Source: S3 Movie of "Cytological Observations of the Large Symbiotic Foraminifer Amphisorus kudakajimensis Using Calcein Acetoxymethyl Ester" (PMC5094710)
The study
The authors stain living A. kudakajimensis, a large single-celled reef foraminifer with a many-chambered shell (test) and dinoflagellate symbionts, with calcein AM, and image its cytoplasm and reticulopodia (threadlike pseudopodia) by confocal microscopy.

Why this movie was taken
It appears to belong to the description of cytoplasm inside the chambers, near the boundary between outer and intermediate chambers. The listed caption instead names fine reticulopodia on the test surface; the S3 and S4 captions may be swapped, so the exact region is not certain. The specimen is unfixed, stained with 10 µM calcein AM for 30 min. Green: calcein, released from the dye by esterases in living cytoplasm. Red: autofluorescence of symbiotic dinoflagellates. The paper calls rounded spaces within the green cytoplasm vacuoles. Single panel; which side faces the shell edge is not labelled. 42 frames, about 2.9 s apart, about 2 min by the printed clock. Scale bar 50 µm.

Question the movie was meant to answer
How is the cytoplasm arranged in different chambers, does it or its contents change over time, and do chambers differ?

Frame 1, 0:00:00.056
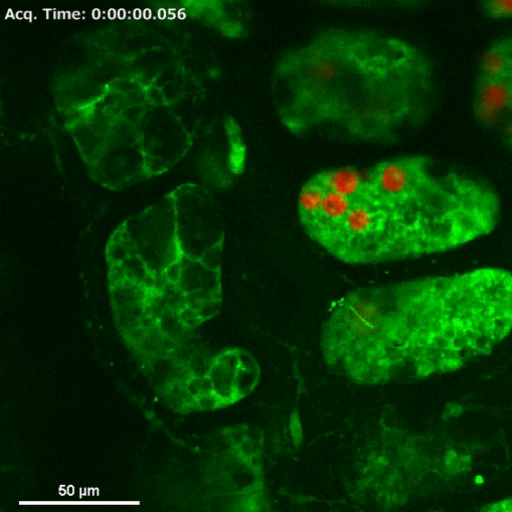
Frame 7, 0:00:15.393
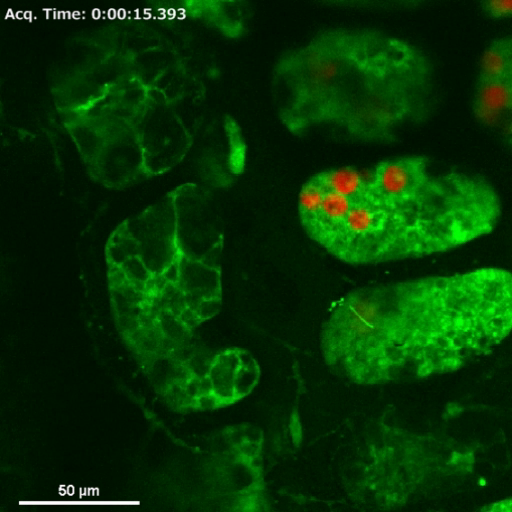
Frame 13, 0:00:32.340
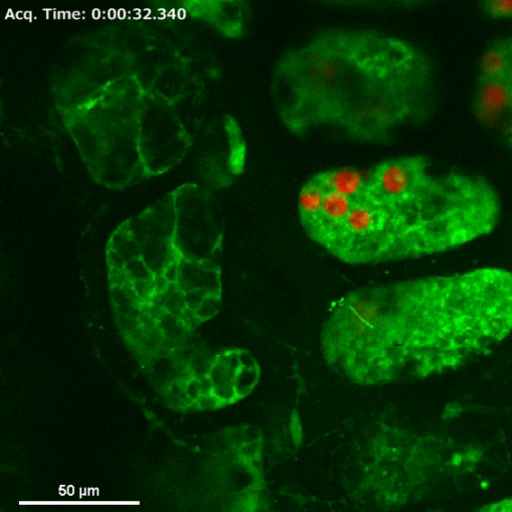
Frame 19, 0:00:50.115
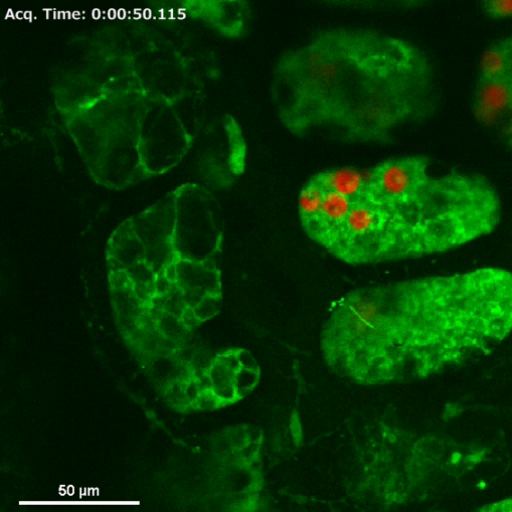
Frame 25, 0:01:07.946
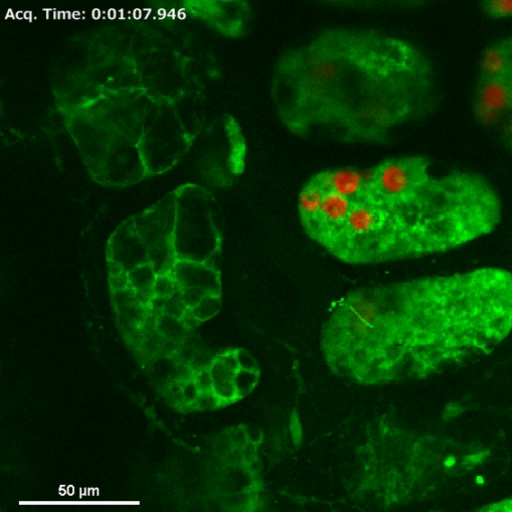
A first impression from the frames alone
An open mesh of cytoplasmic strands becomes a closed, honeycomb-like foam within two minutes. Seen: in frames 1-10 the middle of this chamber is an irregular mesh with many open-ended strands and unclear vacuole outlines. By frames 26-42 the same area shows rounded, mostly closed outlines meeting at three-way junctions, with a matching honeycomb in the lower lobe. The change runs mostly one way and involves the whole profile, so it differs from the local strand shifts described in the notes. Known: films under tension relax toward rounded compartments and three-way junctions. Inference: the cytoplasm may be passing from a motor-driven strand network to a relaxed foam, for example because active pulling weakens under dye or laser load, or as a normal cycle of chamber cytoplasm. Slow vertical movement of chamber contents could give part of the same picture.

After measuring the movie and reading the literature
Foamy cytoplasm rearranges; relaxation to foam not shown
In the one foamy chamber that could be measured, cytoplasm walls come to look more complete over two minutes, but each part of the chamber changes differently and movement does not slow, so vacuoles streaming through a thin imaging plane explain it better than a switch from pulled strands to relaxed foam.

The claim is that a foamy outer chamber passes from an open mesh of strands to a closed honeycomb, perhaps as active pulling relaxes. The decisive tests, a z-stack series, light doses and inhibitors, do not exist for this material, and only one chamber in one movie can be measured.

Something does change. The share of this chamber enclosed by complete walls rises at five of five thresholds, for example from 0.29 to 0.49. Loose strand ends fall from 87 to 70, and outlines become slightly rounder. The two symbiont-side chambers gain no enclosed area. These results favour the first reader.

The change is not the one described, however. The reader placed it in the middle and the lobe. Nearly all newly enclosed area lies in the shoulder, where large spaces gain complete outlines; the middle and lobe stay flat. In the middle, a bright knot and blurred small spaces give way to clearer vacuoles: loose ends fall from 25.3 to 15.6, but closed loops do not increase (10.5 to 10.0). The lobe is already a closed foam in frame 1, and ends with more and smaller compartments.

Relaxation should also slow the motion. Image correlation over eight frames is not higher at the end in the middle, is about level in the shoulder, and falls in the lobe from 0.933 to 0.845.

Movement through the plane can explain much of this. Mixing a shifted second layer into late middle frames restores early-like loose ends and wall contrast, while blur and haze do not restore the ends. The match is incomplete, because the mixture loses closed loops that the real early frames keep. In the lobe, the new wall brightens along its central stretch together within about 6 s, after faint earlier signal. That resembles a wall rising into the plane, though one event cannot prove it.

The authors describe streaming cytoplasm and contractile vacuoles in this movie, and Fig 3C shows this field near the start. A related porcelaneous species has moving seawater vesicles. S4 has no foamy chamber; two of its ten measured chambers show falling ends, so such drifts also occur in condensed cytoplasm.

Seen: more complete walls, mainly in the shoulder, and a clearer middle, in one of one foamy chamber. Inferred: ordinary streaming and vacuole rearrangement through one plane, about 70%. Untested: any cause. Foam relaxation, about 10%, has no direct support.

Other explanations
(1) Motor-driven network relaxing to tension-shaped foam, from dye/light load or a normal cycle; about 10%. Mechanism wholly untested. For: whole-chamber enclosed area, circularity and wall ratio rise and ends fall. Against: lobe closed at frame 1, no loop gain in the middle, no slowing, lobe cells subdivided rather than just rounded.
(2) Stage or specimen focus drift; about 7%. For: above-threshold symbiont areas shrink (one 187->79 px), which bleaching could also give; basin area also rises in one control chamber, R2 (72->96 um2, p 0.01). Against: outlines and a rod-like mark stay put; wall ratio is 1.25->1.25 in R1 and 1.23->1.25 in R2 (p 0.05, small); blur or haze of late middle frames gives only 13-19 ends, not 25.
(3) Real local swelling, fusion or fission as the main cause; about 13%. For: large shoulder space appears over about a minute. Against: the lobe wall appears nearly at once with faint earlier signal.
A minor point against my neighbour contrast: upper-left ends also fall at the stricter threshold (32.7->27.1, p 0.01), though its wall ratio falls 1.36->1.28.

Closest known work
Nearest: PMC5094710 (source, opened): same chamber and movie, streaming and contractile vacuoles described in words. Left as new: only the measurements of closure by subregion, in one chamber.
PMC11329275 (opened, passages): live porcelaneous foraminifer P. eburnea, seawater vesicles 1-5 um moving through the cell. Same: mobile seawater compartments. Differs: smaller vesicles, lumen/membrane dyes, no foam geometry.
PMC12399780 (opened, passages): vacuoles in frozen Bolivina spissa; no dynamics.
PMC9282455 and PMC10972560 (not opened, search text only): yeast vacuole fission, a general precedent.
Eight searches returned no report of this transition in foraminifera; the search covers titles and abstracts only.

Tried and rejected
Region masks in checks and boxes in a check were misplaced (label strip ignored); their region numbers are superseded by checks, apart from whole-frame symbiont areas. A check crashed and a check returned nothing; redone in a check. My first report said that shoulder loops fall and left out the rise in whole-chamber enclosed area; a check showed the first was partly a mask cut, and both are corrected. It also described the lobe wall as an indentation followed by division; a check weakens that. In a check only the middle of the traced path (about x 221-230) lies on the new wall. Repeated frames, lateral drift and simple defocus were tested and rejected as the main cause; bleaching is small.

